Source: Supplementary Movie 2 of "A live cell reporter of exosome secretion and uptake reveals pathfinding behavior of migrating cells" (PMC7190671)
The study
The authors build a brighter, stably expressed live reporter of exosome secretion (exosomes are small vesicles released when multivesicular bodies fuse with the plasma membrane) and use it to film exosomes and cell behaviour in culture and in living animals.

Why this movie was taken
It is the 2D culture part of their work on secreted exosomes and cell migration. Human HT1080 fibrosarcoma cells stably express two markers and move on a fibronectin-coated glass-bottom dish. Green is pHluo_M153R-CD63, the exosome-associated protein CD63 carrying a pH-sensitive GFP; it is almost dark in acidic compartments and fluoresces at neutral pH, so it reports CD63 at the cell surface and on vesicles outside cells. Magenta is mCherry-CaaX, a plasma membrane marker. Overlap of the two appears white. Single merged panel, live epifluorescence imaging, one frame every 5 min, clock 0 to 350 min. Scale bar 50 µm. No drug or knockdown is used.

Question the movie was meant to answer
How do migrating cells move and extend protrusions relative to CD63-positive material outside cells?

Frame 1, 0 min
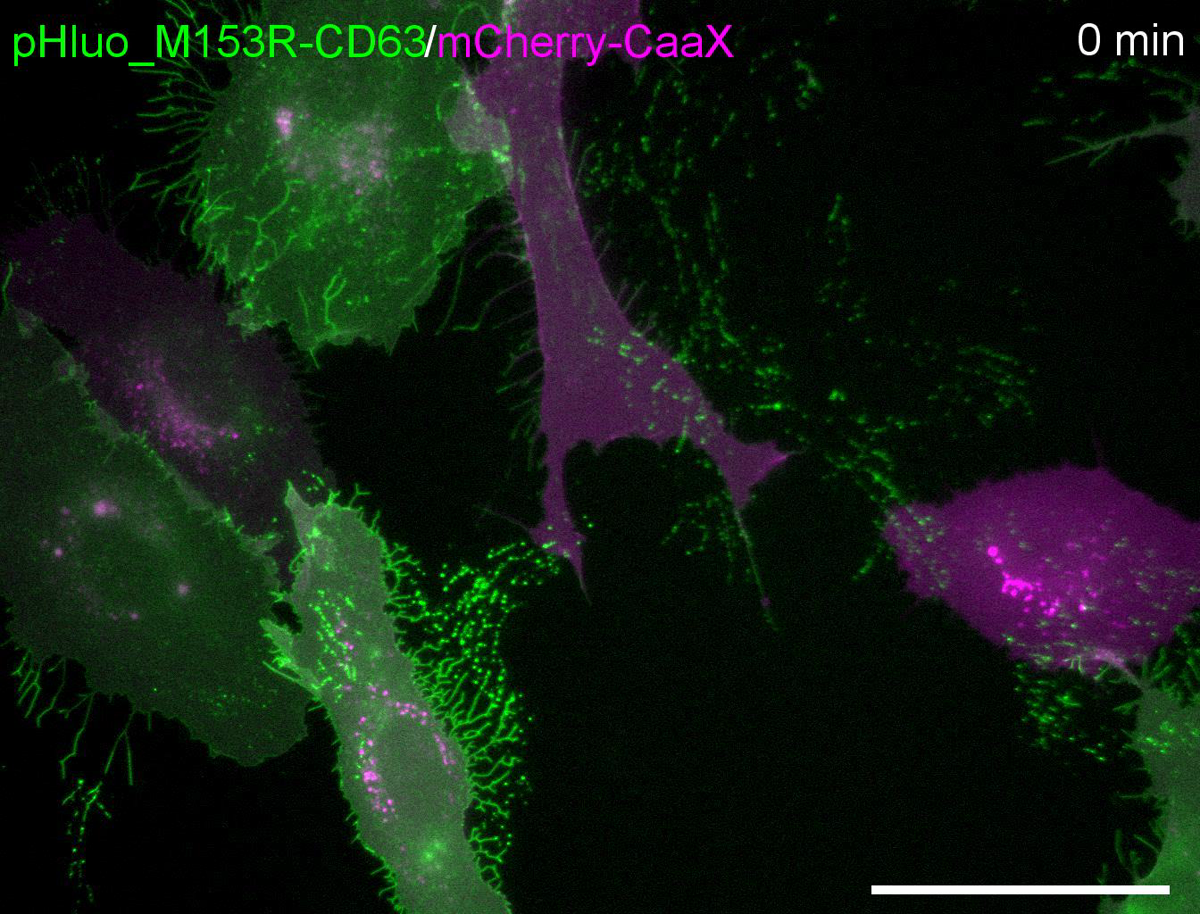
HT1080 fibrosarcoma cells crawl on fibronectin by pushing out actin-driven protrusions, anchoring them through integrins and pulling the rear free. They also release exosomes when multivesicular bodies fuse with the plasma membrane, exposing CD63 to neutral pH so that pHluo_M153R-CD63 lights up. The movie asks whether protrusions and cell paths follow CD63-bearing material left on the dish.

The cells already share a marked substrate. CD63 puncta lie in streaks and patches on cell-free ground, probably left by cells that have moved on. They could be exosomes, but also fragments of retraction fibres or migrasomes, since CD63 at the surface labels those too. Several CD63-rich cells bear branched, beaded CD63-positive fibres along their edges, most densely on the elongated cell at lower left, suggesting that membrane is being left behind there. Perinuclear mCherry-CaaX spots with little pHluorin signal are probably acidic endolysosomes, where mCherry survives and pHluorin is quenched.

The central cell has little CD63 signal of its own, so the puncta across its lower right flank probably belong to deposits it overlies. It is forked: one arm reaches the deposit beside the CD63-rich cell, the other lies among scattered puncta. A single frame cannot show whether either arm is advancing or was guided there.

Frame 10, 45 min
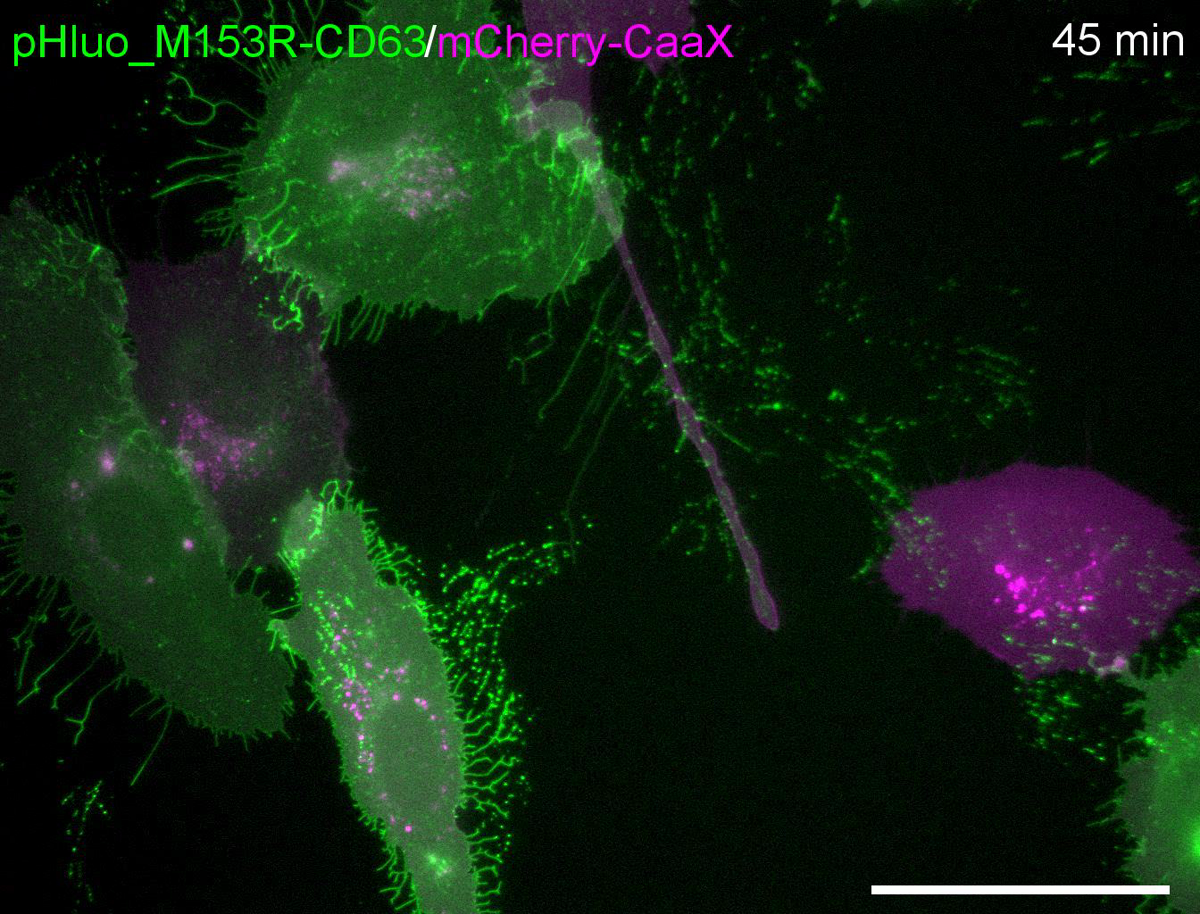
The central cell is withdrawing most of its forked end. The broad web between the arms collapses, the arm beside the CD63-rich cell's deposit pulls back mostly between 20 and 40 min, and the cytoplasm gathers into one thin process. That process fills out along a slender strand already present at 0 min, and its tip barely moves, ending in a bulb. This fits a rear or abandoned protrusion losing adhesions under actomyosin tension while one anchor holds, so contact with a CD63 deposit did not stabilise the other arm.

The puncta under its flank stay put as the cell thins off them, confirming that they are substrate-bound. Faint CD63-positive fibres mark the retracted arm's path, and beaded streaks remain where the upper-right cell left view. Retraction therefore deposits CD63-bearing membrane, whether or not exosomes are also present.

The upper CD63-rich cell moves onto the central cell's stalk behind a ruffling edge, trailing fibres on its opposite side.

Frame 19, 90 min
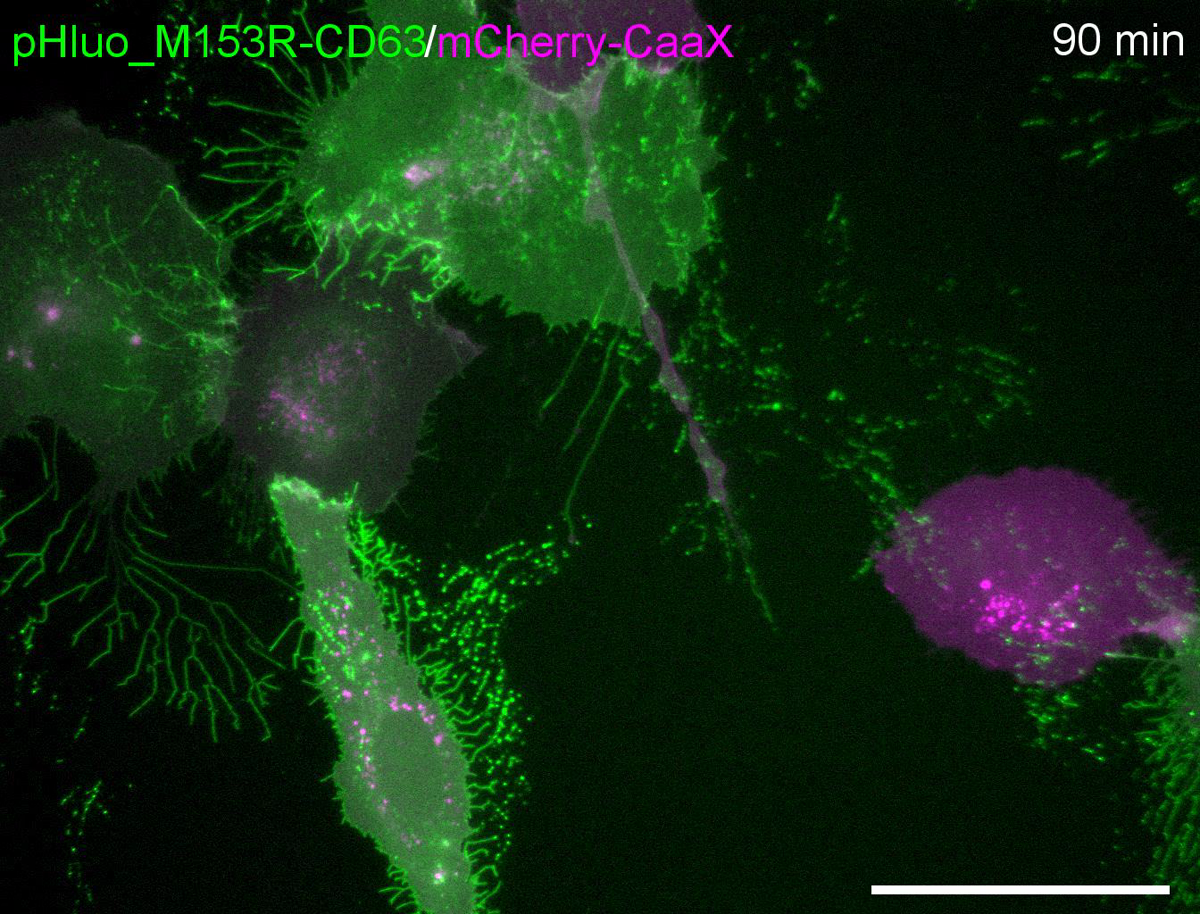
The far-left cell is completing a migration cycle, releasing its rear while its front spreads. Its long lower lobe thins and snaps back about 40 µm, mostly between 60 and 80 min, and a smooth lamella advances on the opposite side. The emptied footprint becomes a fan of branched CD63-positive fibres converging on the cell. Probably the membrane stays tethered at old adhesions and is drawn into tubes that merge as the edge narrows, so this deposit is retraction fibre, not scattered exosomes. One taut fibre also links the retreating lobe to the elongated cell's flank.

The central cell's outermost anchor also gives way after 50 min. Its process shortens by roughly 20 µm, leaving a thin CD63-positive trail exactly where it lay, so even this CD63-poor cell sheds a marked path.

The upper CD63-rich cell advances about 14-17 µm across the stalk and onto older puncta, while its trailing fibres lengthen. CD63-marked ground is therefore passable and perhaps favoured, but the far-left cell's lamella advances over ground with few visible puncta, so guidance remains unproven.

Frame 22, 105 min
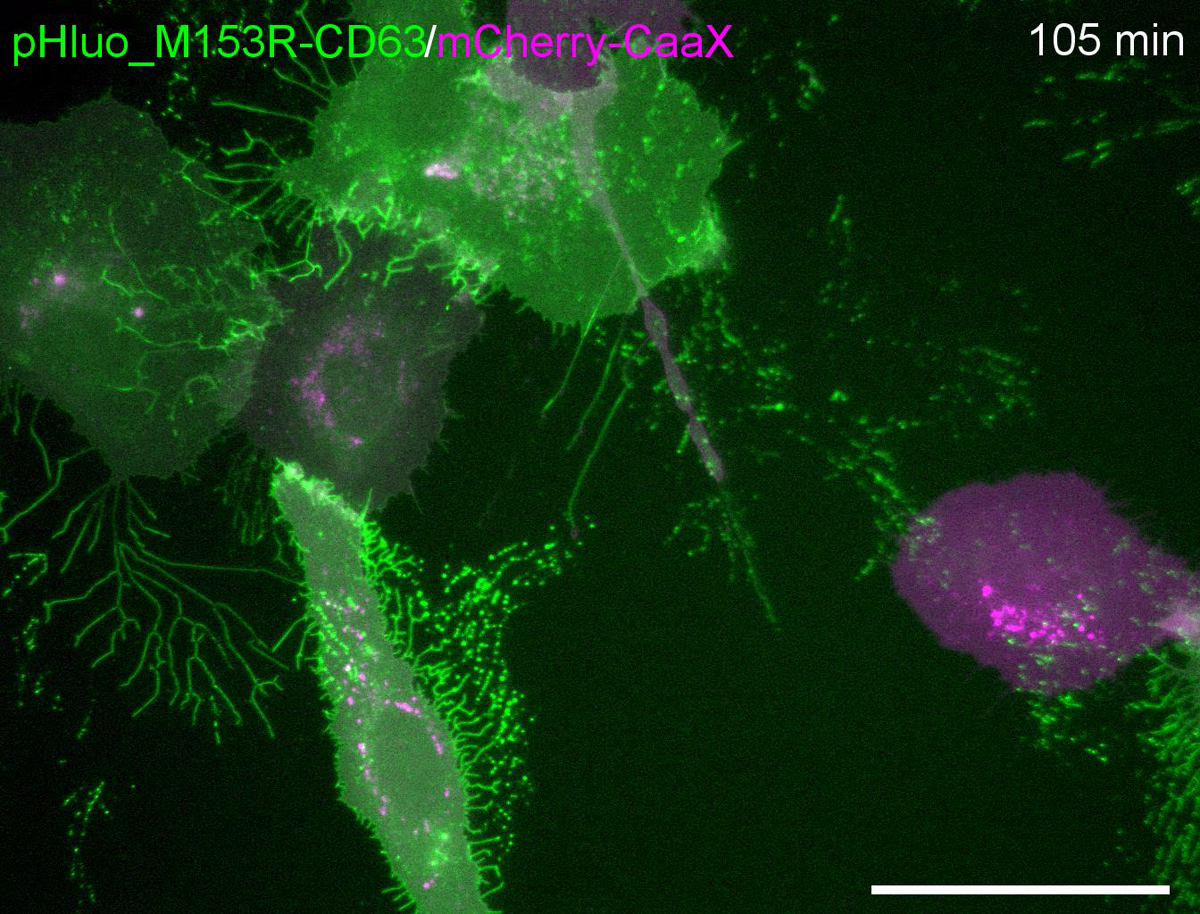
The far-left cell now spreads onto ground its neighbours have just marked. Its front advances roughly 5-8 µm into the gap, covering the outer ends of the upper CD63-rich cell's trailing fibres and meeting the dim cell beside it. One fibre at its edge curls into a hook at 95 min, then appears straightened by 100 min, as if the advancing cell tugs on it. The branched fibres within its outline reorganise as the margin moves beyond them, so some may ride on the cell surface rather than on the dish. This adds to the earlier advance over sparsely marked ground, but crowding places the fibres in its path anyway. Its own fan stays in place.

The dim cell loses its pointed corner by 95 min and rounds off. The upper cell moves another 4 µm or so over older puncta, its leading rim now brighter in CD63, probably folded membrane. The rightmost cell withdraws its pointed edge from a punctate streak, so marked ground does not hold every edge.

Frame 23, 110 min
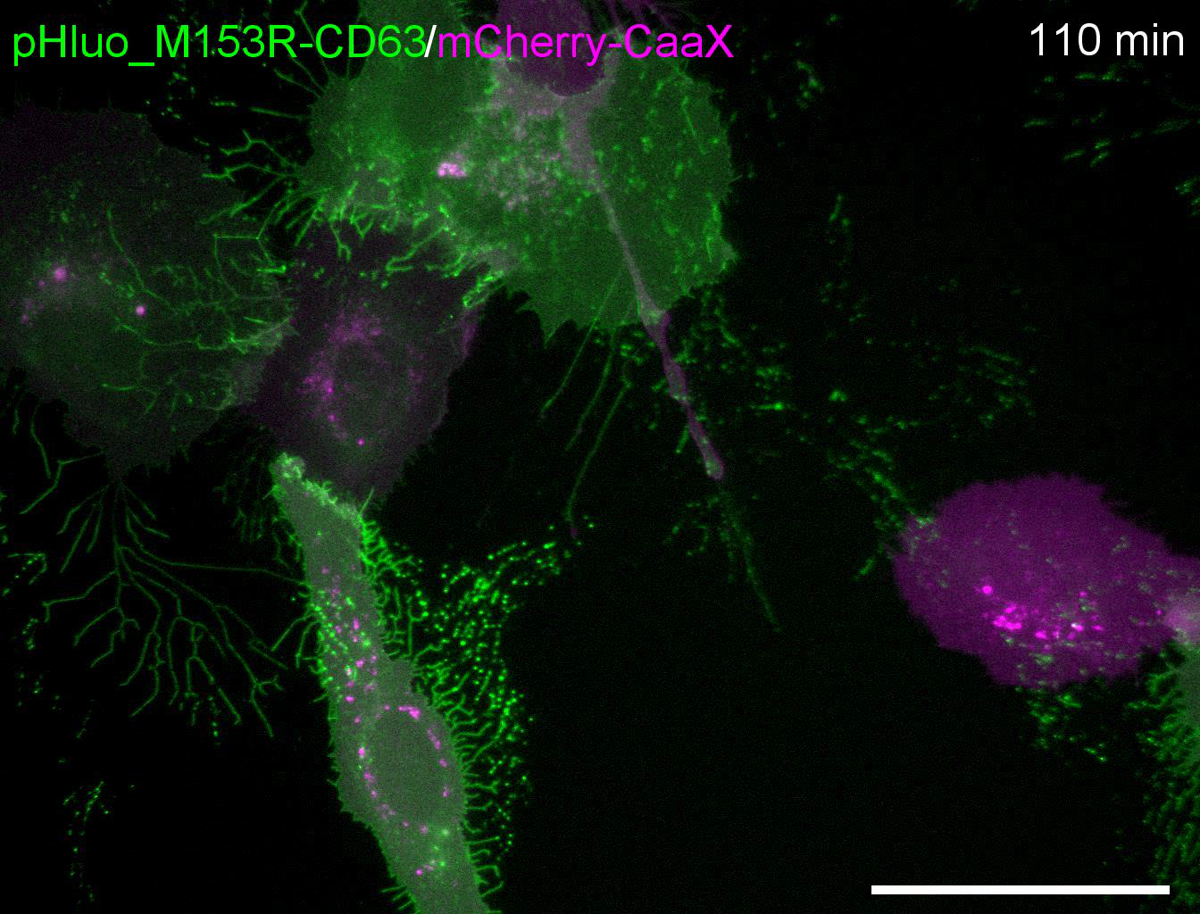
The upper CD63-rich cell keeps crossing the central cell's process, and its leading edge is changing form. The bright fold at the leading corner flattens into a thin lamella, while the neighbouring margin advances about 4 µm along the process and becomes serrated. A ruffle probably either spread onto the dish or sank back into the cell. The bend in the process shifts with this margin while its tip stays put, suggesting that the crossing cell pushes on a flexible, anchored strand.

The fibres behave in two ways. The long straight ones ahead of the upper cell and the far-left fan keep their positions, so they are held by the dish, at least at their outer ends. Those between the upper and dim cells rearrange within 5 min, one forming a narrow loop, so they are probably attached to moving cell surfaces. The far-left cell's lamella pushes a few µm further against the dim cell.

Signal falls across the field and the elongated cell's nucleus becomes clearer, so focus or exposure probably changed; the dimming is not evidence of CD63 loss.

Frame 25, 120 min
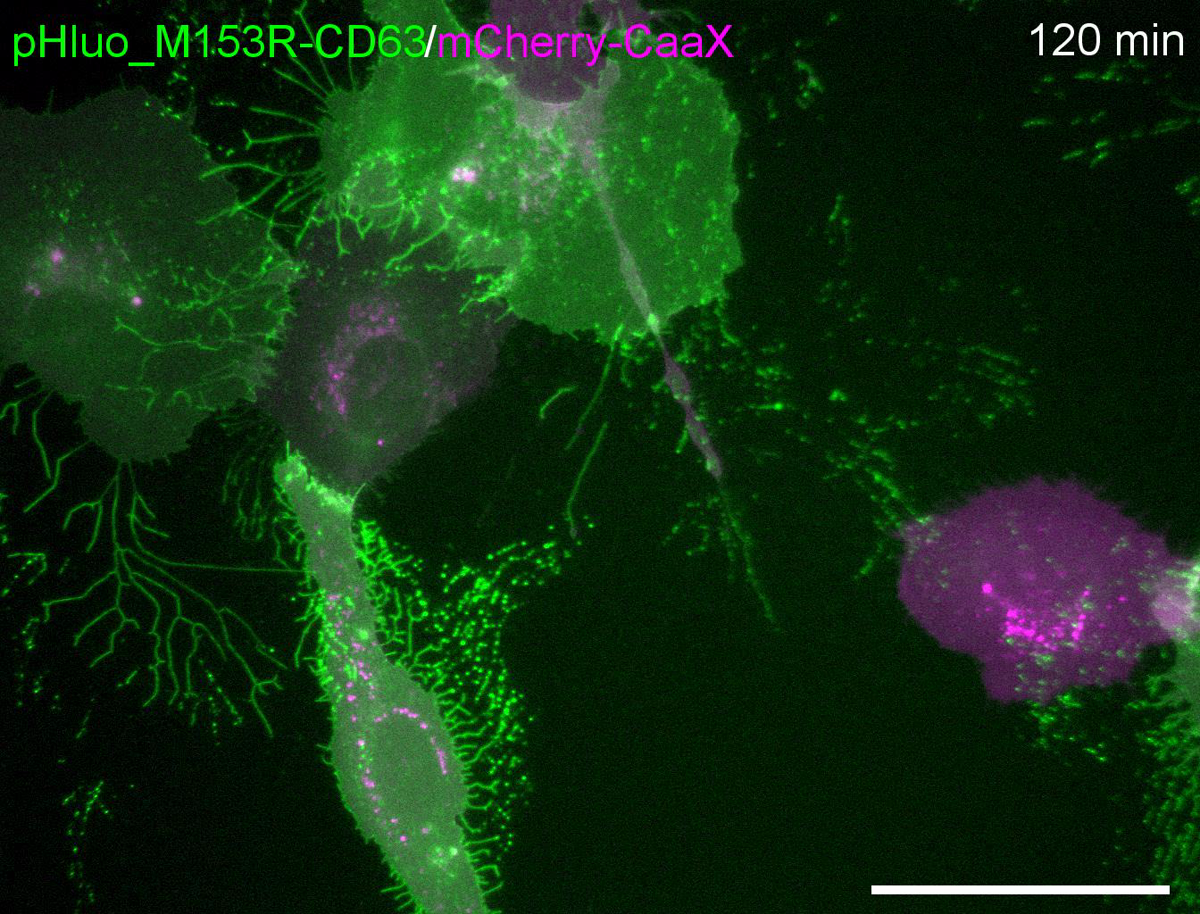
One of the central cell's old retraction fibres loses its hold at the cell end and springs back, showing that it was stretched between cell and dish. It ran from the dish under the upper CD63-rich cell toward the central cell's process. Between 110 and 115 min its roughly 15 µm exposed length shrinks to a curled piece about 8 µm long, while its far tip stays fixed. A neighbouring fibre also loses several µm at its near end by 120 min, so these fibres were not stuck down along their whole length. Breakage or detachment could explain the recoil, and either would turn a retraction fibre into an isolated CD63-bearing fragment resembling a deposit.

The upper cell fills in its serrated front while its opposite margin pulls back, exposing longer fibres, as expected for polarised migration. The dim cell extends a lamella about 6 µm into the gap beside it, over ground with few visible puncta, so dense CD63 marking is not required for protrusion. Background rises too, so the brighter pHluorin is not evidence of more secretion.

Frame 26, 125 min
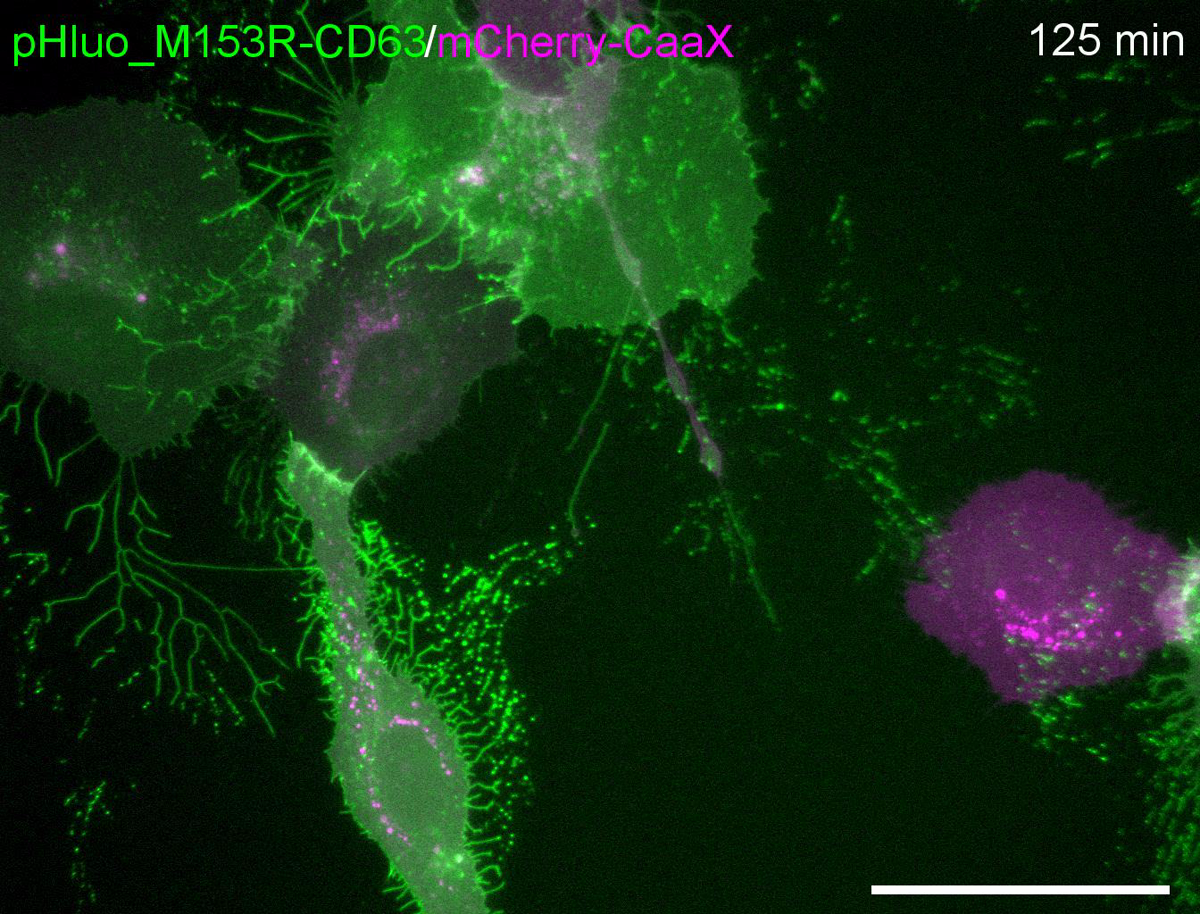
The recoiled CD63-bearing fibre is no longer on the dish as a continuous piece: the curl seen at 120 min is gone, no cell has covered the spot, and only faint specks remain about where its two ends lay. Most of its membrane was probably released into the medium, by detachment or breakage, although capture by a neighbour between frames is possible. Shed membrane is therefore not always a lasting track. The straight fibre beside it keeps its position, and the one nearer the upper cell can still be followed faintly beneath that cell to the central cell's process, so it is probably a retraction fibre of the central cell.

The upper CD63-rich cell turns sideways: its far margin advances about 4 µm while its lower front slips back about 2 µm, exposing marked ground. Beneath its edge, the central cell's process thins and its cytoplasm gathers into swellings, with the tip still anchored.

The dim cell's new lamella withdraws along its lower side, leaving a short fibre, and notches beside the upper cell, while the corner between pushes forward about 3 µm. The rightmost cell retreats further from its punctate streak, again showing that marked ground does not hold an edge.

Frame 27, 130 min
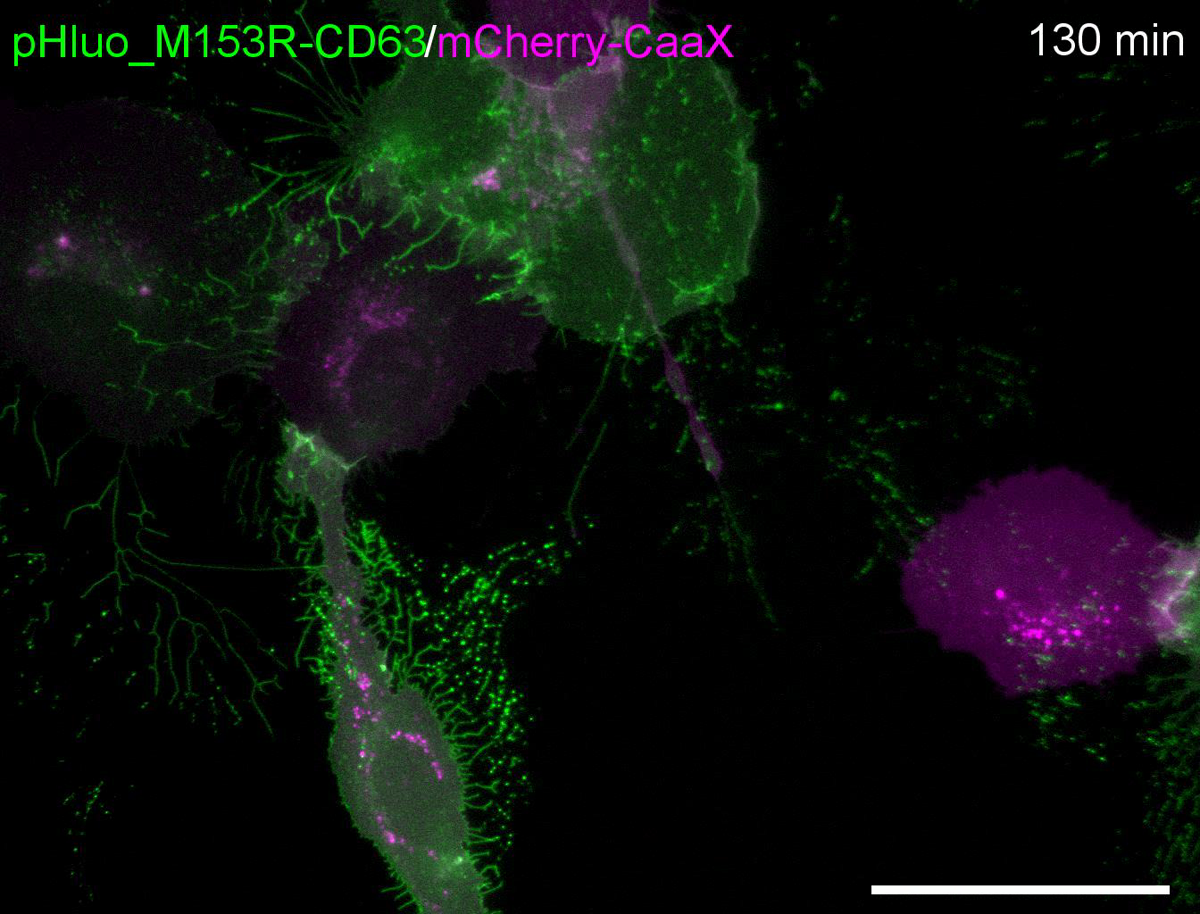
The upper CD63-rich cell reverses its brief sideways shift, so that turn was a fluctuation of its edge rather than a change of course. The far margin stops advancing, slips back by about 1 µm and shows a brighter rim, while the lower front regains roughly 2-3 µm and reaches puncta it had just exposed. A CD63-rich ridge appears just inside this front beyond the central cell's process, probably a ruffle folding back as adhesion lags behind protrusion.

The far-left cell's retraction-fibre fan begins to fail: several outer branches have broken into short pieces and puncta, while the main branches stay continuous.

The dim cell's corner extends about 4 µm, filling the notch beside its neighbour over sparsely marked ground. The elongated cell narrows its neck noticeably while its end stays against the dim cell, exposing more of the fibres along its flank. This probably reflects contraction between two holds, drawing membrane into retraction fibres. The central cell's process straightens with its tip fixed, and the two straight fibres remain in place. Signal and background fall together, so the darker surroundings do not indicate CD63 loss.

